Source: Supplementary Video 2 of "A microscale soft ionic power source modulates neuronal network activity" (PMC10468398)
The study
The authors build a miniature power source from lipid-supported hydrogel droplets that hold salt gradients, and test what its ionic current does to neurons in 3D microtissues and in mouse brain slices.

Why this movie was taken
It shows one culture age in a comparison of neural microtissues cultured for different periods. Human iPSC-derived neural progenitor cells in a Matrigel sphere, cultured 17 days, are coated with low-salt agarose and joined to a droplet device (0.5 M CaCl2 in its high-salt droplets). No GABA is mentioned for this movie. Green is Fluo-4 Direct, an intracellular calcium dye, brighter when calcium rises. Single panel, confocal; by the methods, maximum projections of about 50 µm depth, 1.28 s per frame. The opening title card reads 300 s at ×20 speed; its arrow points left to right, the current direction. There appears to be no running clock, and the moment of device attachment is not marked in the frames supplied. Scale bar 150 µm.

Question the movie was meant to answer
Does the calcium signal in a day-17 microtissue change under the ionic current, and if so, when, where and in what spatial pattern?

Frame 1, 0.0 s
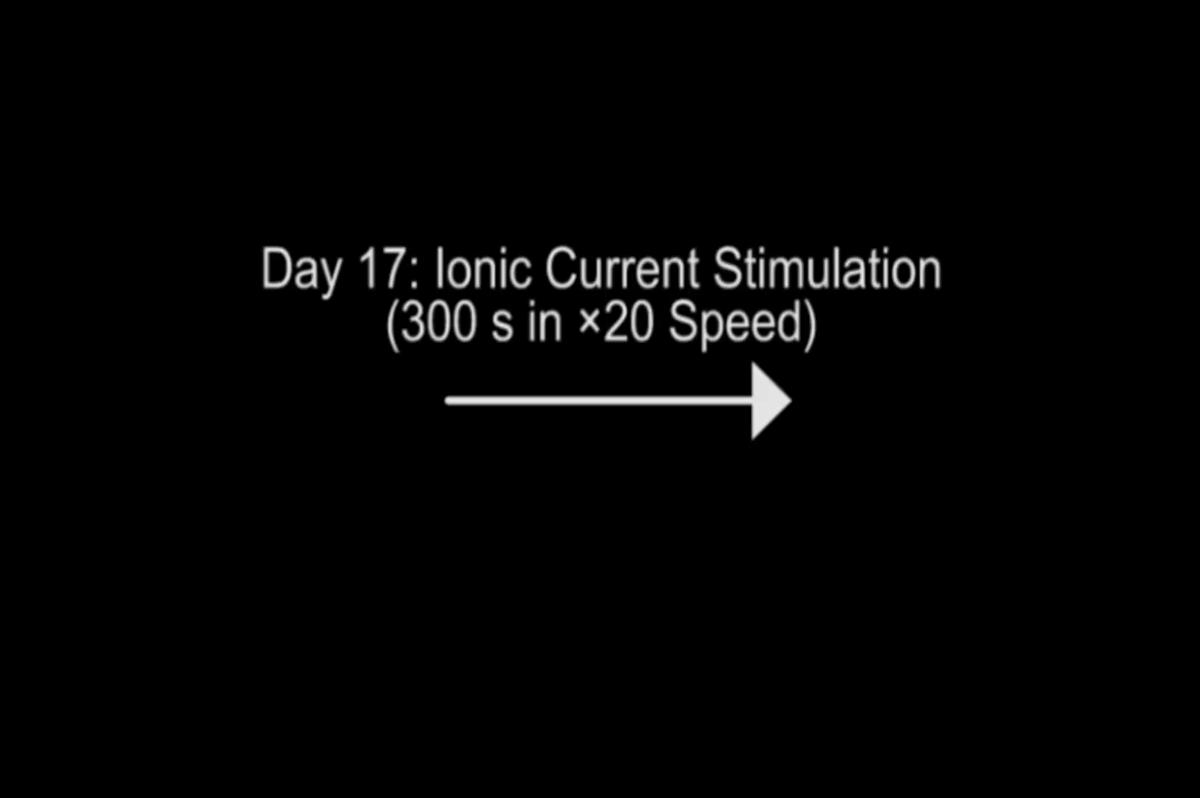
The system is a small sphere of human neural tissue: iPSC-derived progenitors grown for 17 days in Matrigel, by which age some have probably become young neurons linked by neurites. Such cells hold cytosolic calcium near 100 nM, against millimolar levels outside, by pumping it out of the cell and into the endoplasmic reticulum. Depolarisation can open voltage-gated calcium channels, and receptors can release the stores; in other developing neural tissue, gap junctions and early synapses pass such signals between cells. Fluo-4 reports the resulting rise in calcium, not voltage or spikes directly.

The experiment drives ions through this tissue from droplets holding 0.5 M CaCl2. As the salt runs down its gradient, cations should drift along the current and might depolarise cells or raise the calcium around them. A front advancing from the upstream side would suit ion delivery or cell-to-cell relay; scattered, unsynchronised flashes would suit spontaneous activity; a near-simultaneous rise would suit a field acting on all cells or a tightly coupled network.

The tissue's state is still unknown, because this frame is only the title card, giving the culture age, 300 s duration and current direction. No cells or resting calcium level can be judged yet.

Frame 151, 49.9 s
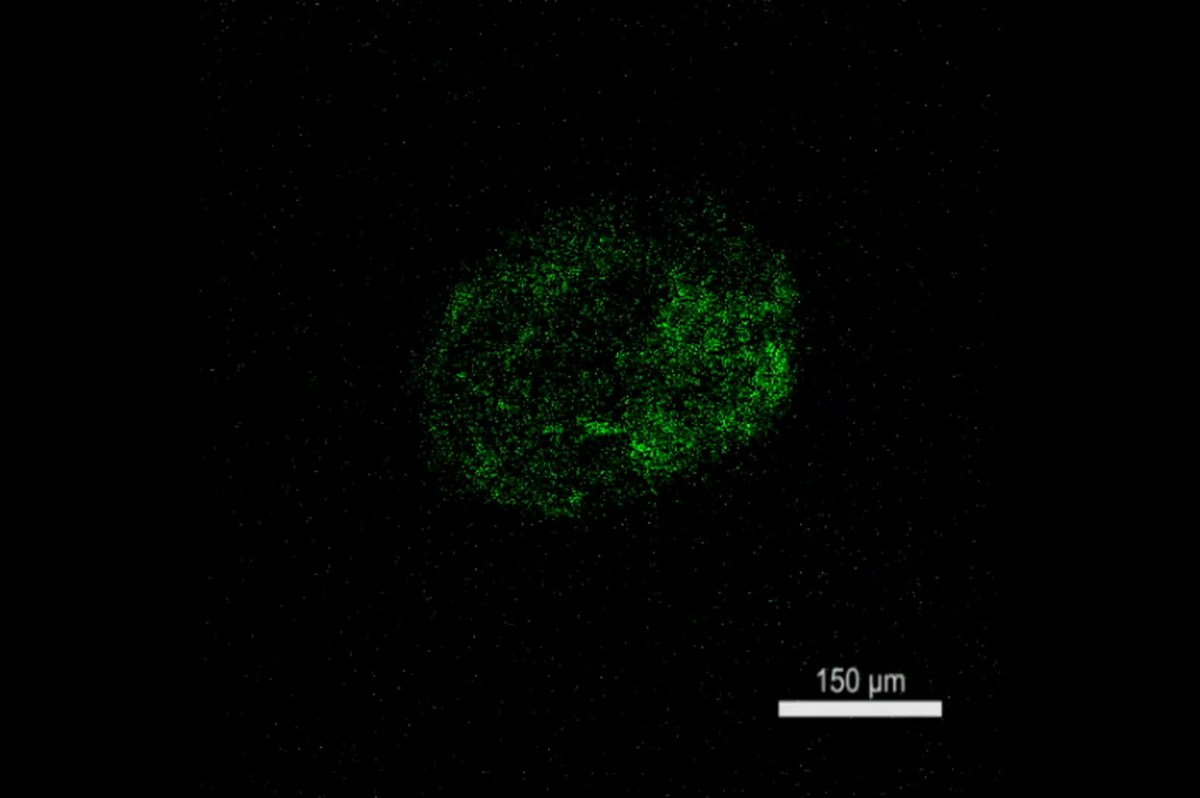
The microtissue appears for the first time, with most of its cells holding calcium low: Fluo-4 is faint and grainy, barely above the detection limit across much of a sphere roughly 340 µm wide. That fits cells whose pumps keep cytosolic calcium near rest. The downstream half is brighter, in a broad patch, a group at the far edge and another along the lower flank, while the centre and upstream half stay dim.

With no earlier view of the tissue, this asymmetry cannot be called a response. The downstream cells may have higher calcium, but Fluo-4 brightness also follows dye loading, cell density and depth, so they may simply be packed more tightly or loaded better. A short streak near the lower middle could be an elongated cell or neurite, though it is too noisy to identify.

Nothing here suggests calcium entering from the upstream side, but whether current is flowing yet is unknown. This frame serves best as a provisional reference: brightening beyond this pattern would indicate a real calcium rise.

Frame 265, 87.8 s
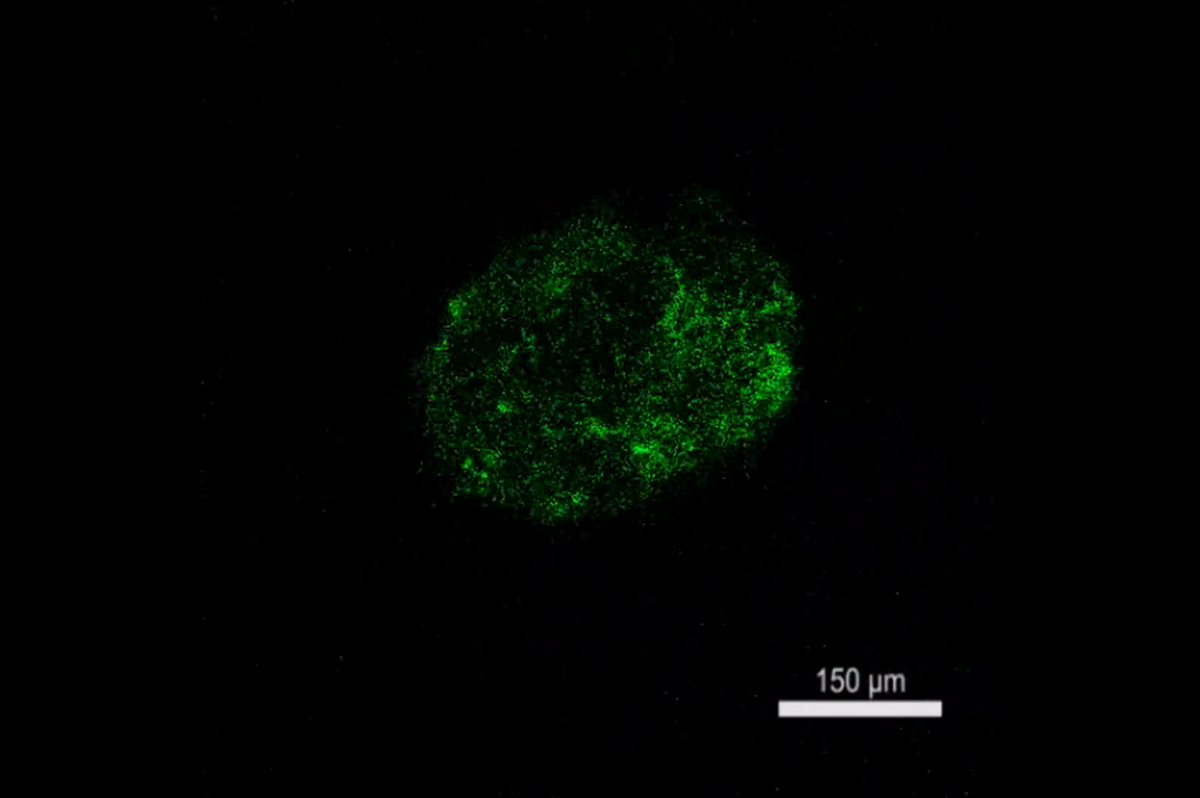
The microtissue has begun to raise its calcium, slowly and most of all on the upstream side. The bright downstream pattern persists, but from about 75 s Fluo-4 climbs in the upstream rim and the upstream lower corner, which are about 36% brighter by 87.8 s, and in the neighbouring lower flank. The downstream groups and the centre gain only about 7 to 16%. The background outside the tissue stays near zero, and a change in detector gain would brighten all regions in the same proportion, so neither explains this bias.

An upstream-weighted start over tens of seconds suits calcium or other ions reaching those cells first and entry slightly outpacing the pumps. It does not look like firing: no cell group flashes and no flash crosses the tissue. The lasting difference between the two halves still fits unequal dye loading or cell density better than a response.

The streak near the lower middle recurs in place, so it is probably a real cell or process, still unidentified. The rise is small enough that a slight focus change could contribute, and because the attachment time is unmarked, it cannot yet be tied to the current.

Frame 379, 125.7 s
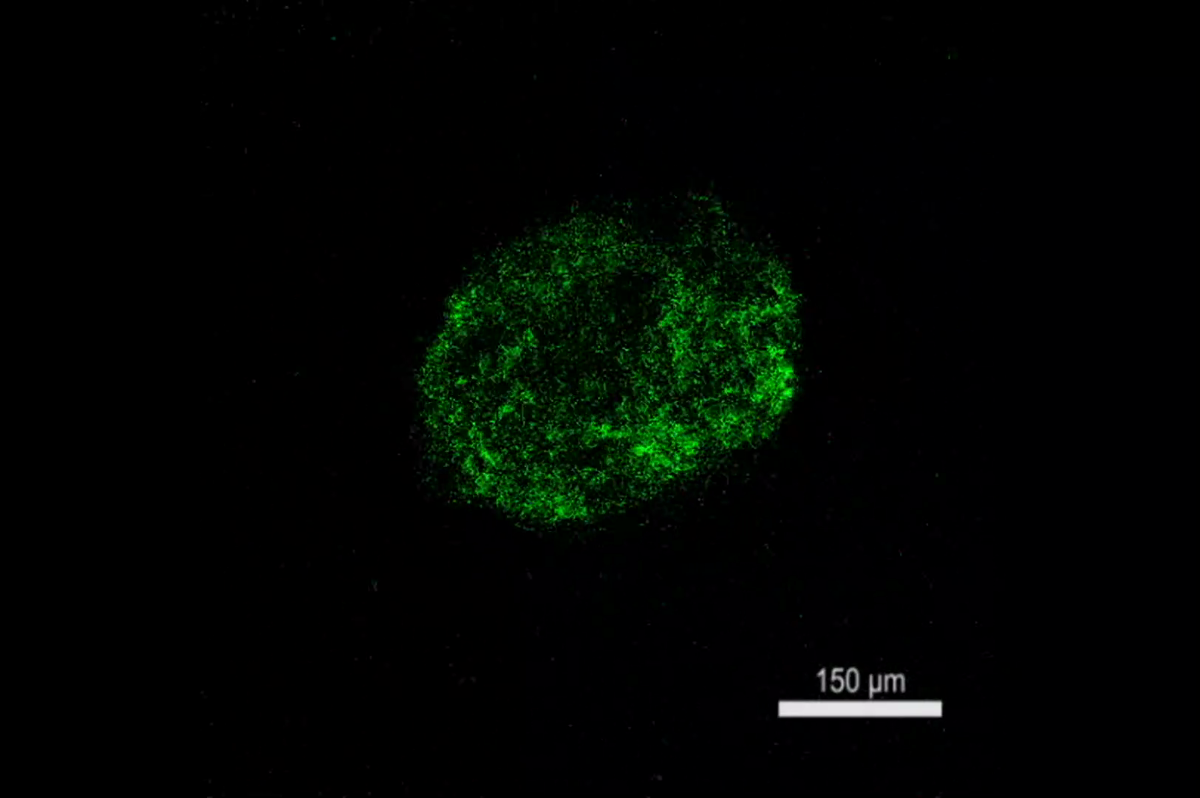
A slow rise in calcium is now spreading out from the upstream lower side of the microtissue. Over these 38 s Fluo-4 gains about 70% in the upstream lower corner, 90% along the neighbouring lower flank and 50 to 60% in the upstream rim and the cluster inside it. The centre gains about a third, the downstream lower group and far edge 20 to 40%, and the downstream upper side and inner arc less than 20%. The gain therefore falls off across the tissue as a gradient rather than stopping at the centre, which is dim but responding. A uniform imaging gain would not do this, though a small focus change could add to it.

Each region brightens over tens of seconds and stays up, so entry is probably outpacing the pumps, through depolarisation-opened channels, extra calcium around the cells, or both. A graded, upstream-first rise suits ions moving in from that side: small ions should diffuse across tissue this size in one to three minutes, depending on how tortuous the spaces between cells are. Relay between neighbouring cells could look similar. A field acting on all cells at once is harder to fit, unless cells differ in threshold. The attachment time is still unknown, so the current remains an unproven cause.

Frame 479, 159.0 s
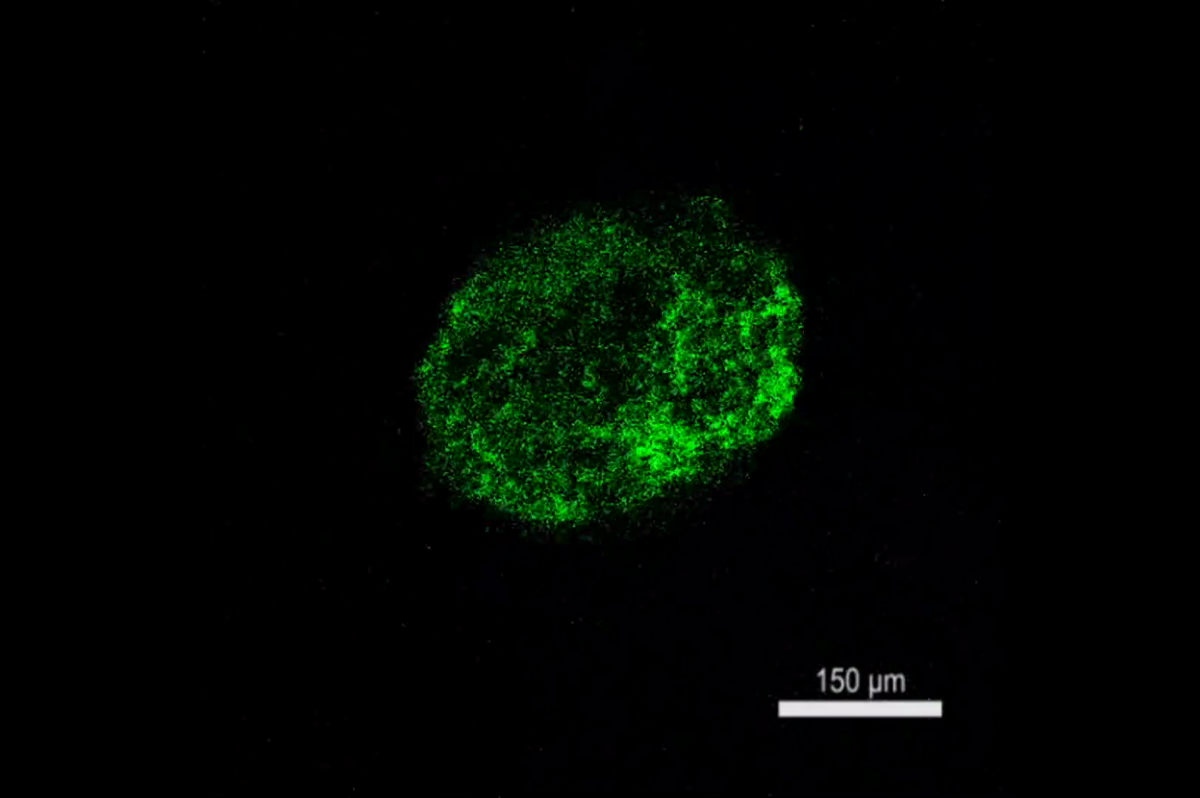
The calcium rise now moves through the centre into the downstream half, as a broad, slow front. Cells that led are slowing: the upstream rim, inner cluster and lower flank gain only about 20% over these 33 s. The centre gains nearly 40%, its fastest climb, and the downstream lower group over 50%, with the far edge and inner arc close behind. The upper side, both upstream and downstream, gains about 30% and is still accelerating. The centre looks dim only beside brighter neighbours, probably because it has fewer cells or less dye.

The order runs obliquely, from the upstream lower corner towards the downstream upper side, so it agrees with the current direction only in part. It advances at roughly 4 to 5 µm/s, more than ten times slower than spreading depolarisation in cortex, about 3 to 5 mm/min (PMC6734429). Such a pace suits ions diffusing or drifting between cells, or a slow chemical relay, better than electrical spread through synapses or gap junctions, which would seem nearly simultaneous here.

The bright downstream cells add most signal but do not gain a larger multiple than the upstream cells did, so more dye, rather than more calcium channels, may be enough to explain their prominence.

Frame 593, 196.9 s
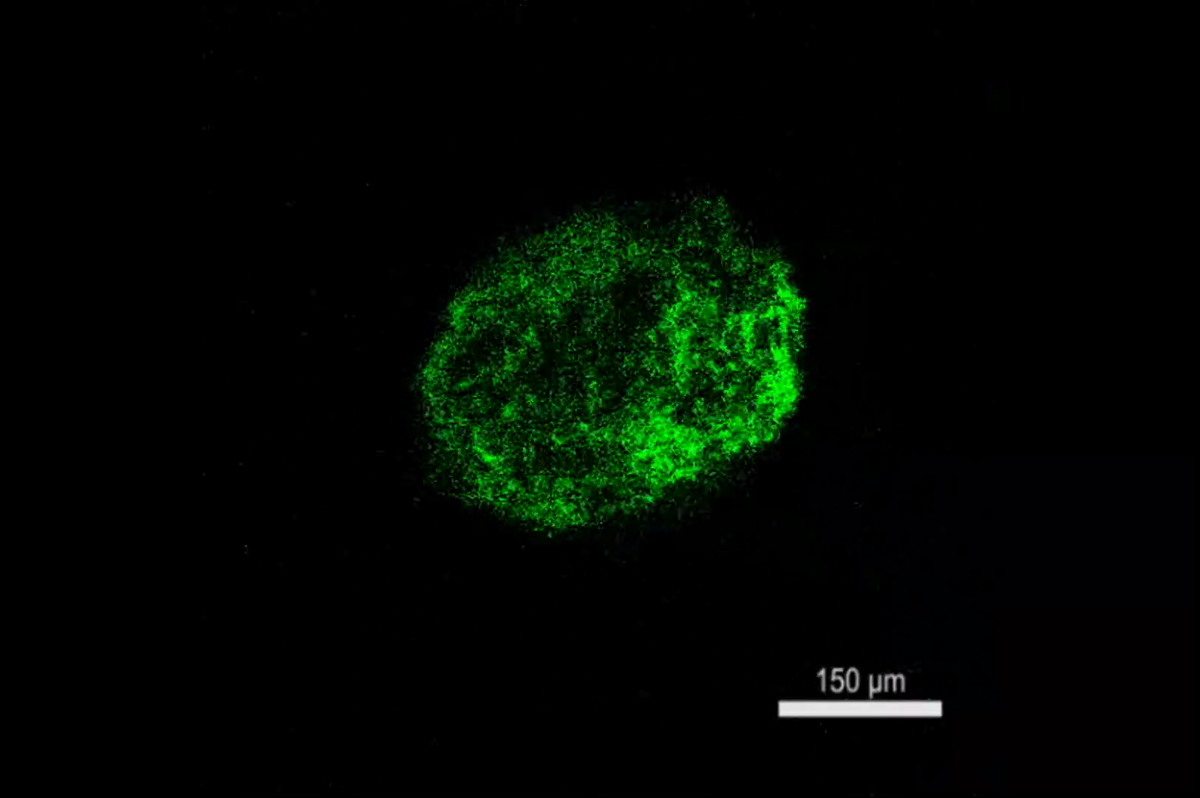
The calcium rise reaches its last cells while those that led level off. The lower corner, inner cluster and lower flank on the upstream side gain under 5% over these 38 s, and the centre gains about 10% and then stops. The far downstream edge and the whole upper side still climb by about a quarter, the inner arc by nearly a fifth and the downstream lower group by about 14%. The far edge fills into a more continuous band because its upper cells are catching up.

The cells that have levelled off hold their calcium without a dip, so entry there is probably now matched by the membrane pumps, sodium–calcium exchange and uptake into stores, which work faster as cytosolic calcium rises. Their early levelling is not a loss to the downstream side. This speaks against a field that simply depolarises one end and hyperpolarises the other, and for a shared calcium load that arrives at different times.

Continued dye loading could also brighten the tissue slowly, since Fluo-4 Direct is designed for no-wash use, and dye soaking in from one side could produce a gradient. The current therefore remains an unproven cause.

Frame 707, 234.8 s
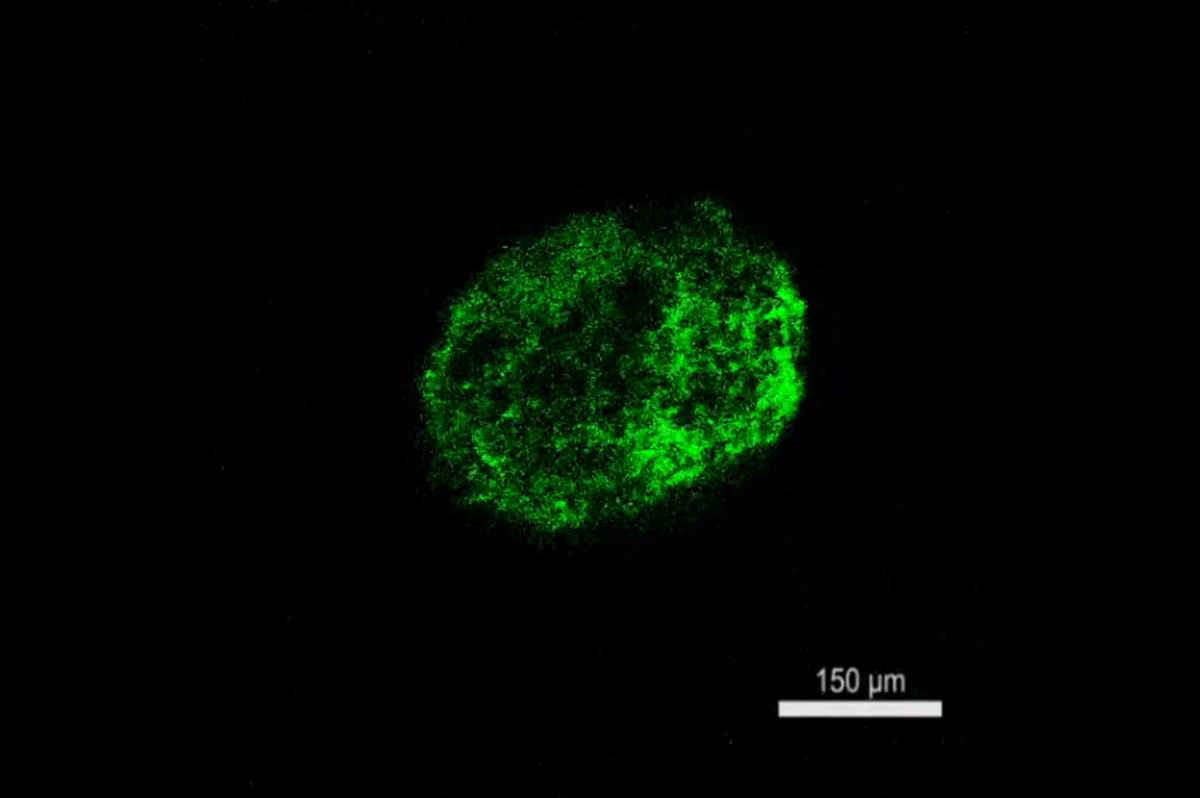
Most of the microtissue has reached a plateau, but the cells on its upper side have not. Over these 38 s the upstream lower corner and inner cluster, the lower flank, the downstream lower group and the centre change by no more than a few per cent. The far edge adds about 5% and the inner arc 8%, while the upper flank and the downstream upper side gain a further 13 to 17%. These are the cells the rise reached last, so they are probably finishing the same climb. No synchronised flash accompanies it.

In the steady cells, entry is probably balanced by removal. If current is driving entry, its salt gradient may also be running down, but a fading drive should slow all cells together, whereas here the levelling follows the order in which they rose.

That staggered levelling gives little support to a uniform continuation of dye loading, though dye soaking in from one side, or the tissue shifting slightly through the focus, could still add to the late gains. No region clearly falls, so the cells have not restored their earlier low calcium, if calcium is what rose.

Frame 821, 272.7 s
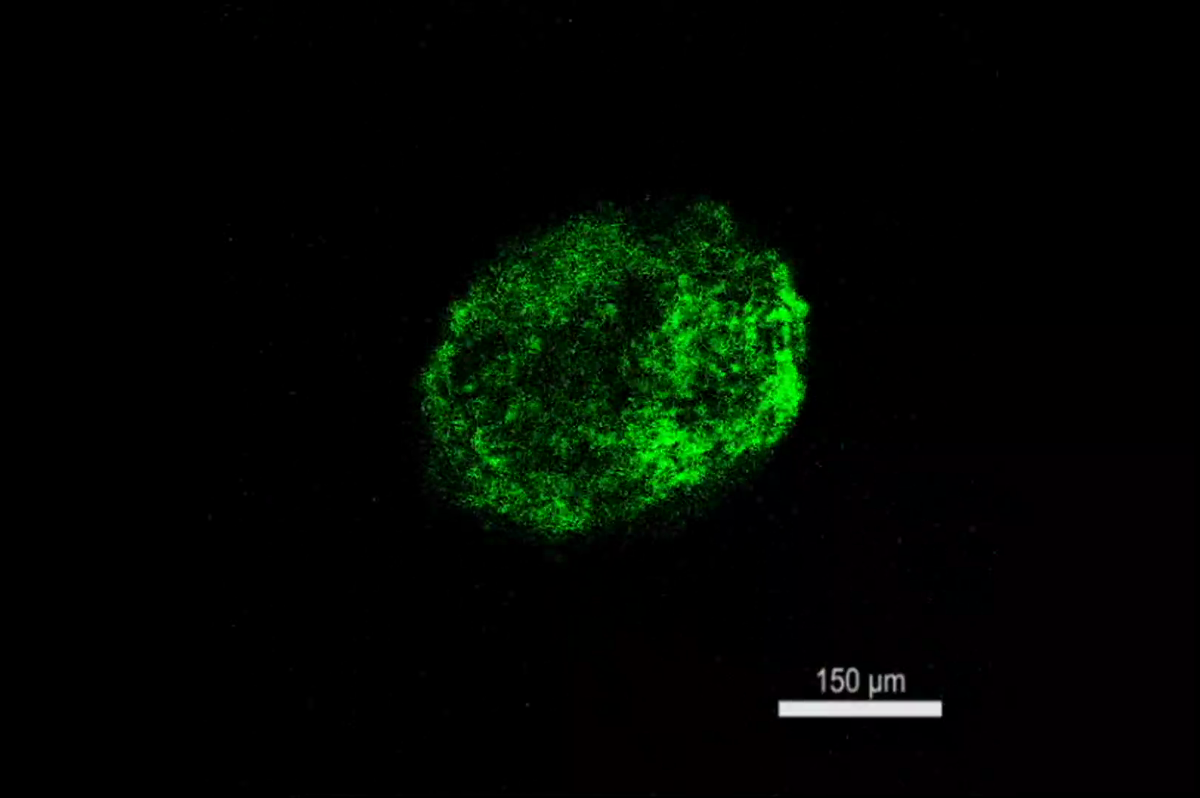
The microtissue keeps its calcium high, but its two sides are beginning to diverge. The downstream upper side still gains nearly 10% over these 38 s and the inner arc about 3%, a slow continuing climb. The upstream lower corner and inner cluster, among the first to rise, slip by about 3 to 4%. The far edge, the downstream lower group and the lower flank stay level. No wave or synchronised flash appears.

The early cells may be starting to clear calcium, by faster pumping or because less enters. The loss is small, however, and bleaching, dye leakage or a slight loss of focus in the slowly drifting tissue could explain it. Bleaching alone would not lower one side while the other brightens.

Most cells have now held their level for over a minute. A single emptying of the endoplasmic reticulum would usually fade as the pumps clear the calcium, so continued entry, or pumps too weak to restore rest, is more likely. Calcium overload in stressed cells could look the same; a fall after the current stopped would help separate them.

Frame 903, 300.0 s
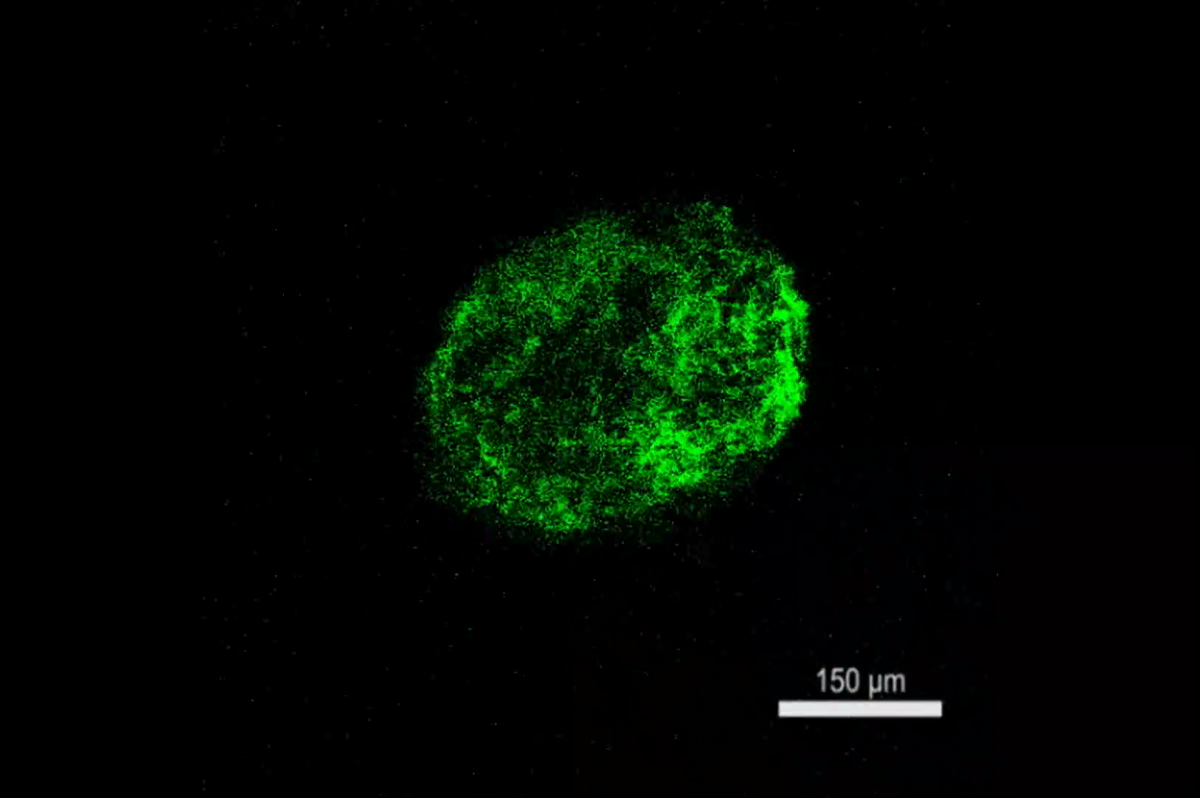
The microtissue ends the recording with its calcium still raised, at about 2.6 times its starting Fluo-4 signal. The cells that rose last, on the downstream upper side and in the inner arc, add another 2 to 4% by 300 s. The upstream lower corner and inner cluster slip by a further 3%, so any clearance there is small and could equally be bleaching or focus. The far edge, the downstream lower group and the lower flank hold level.

Over the whole movie, this day-17 tissue shows one slow, sustained rise. It starts on the upstream lower side by about 75 to 85 s, passes through the centre, which reaches half its gain near 134 s, and reaches half in the far edge and arc near 155 s and on the downstream upper side near 174 s. Prolonged calcium entry that spreads through the tissue and is then balanced by removal fits this better than synchronised firing, and ions carried in with the current could drive it. Without the attachment time, a no-current control or a recovery period, that cause, with cell stress and dye uptake as alternatives, remains unresolved.

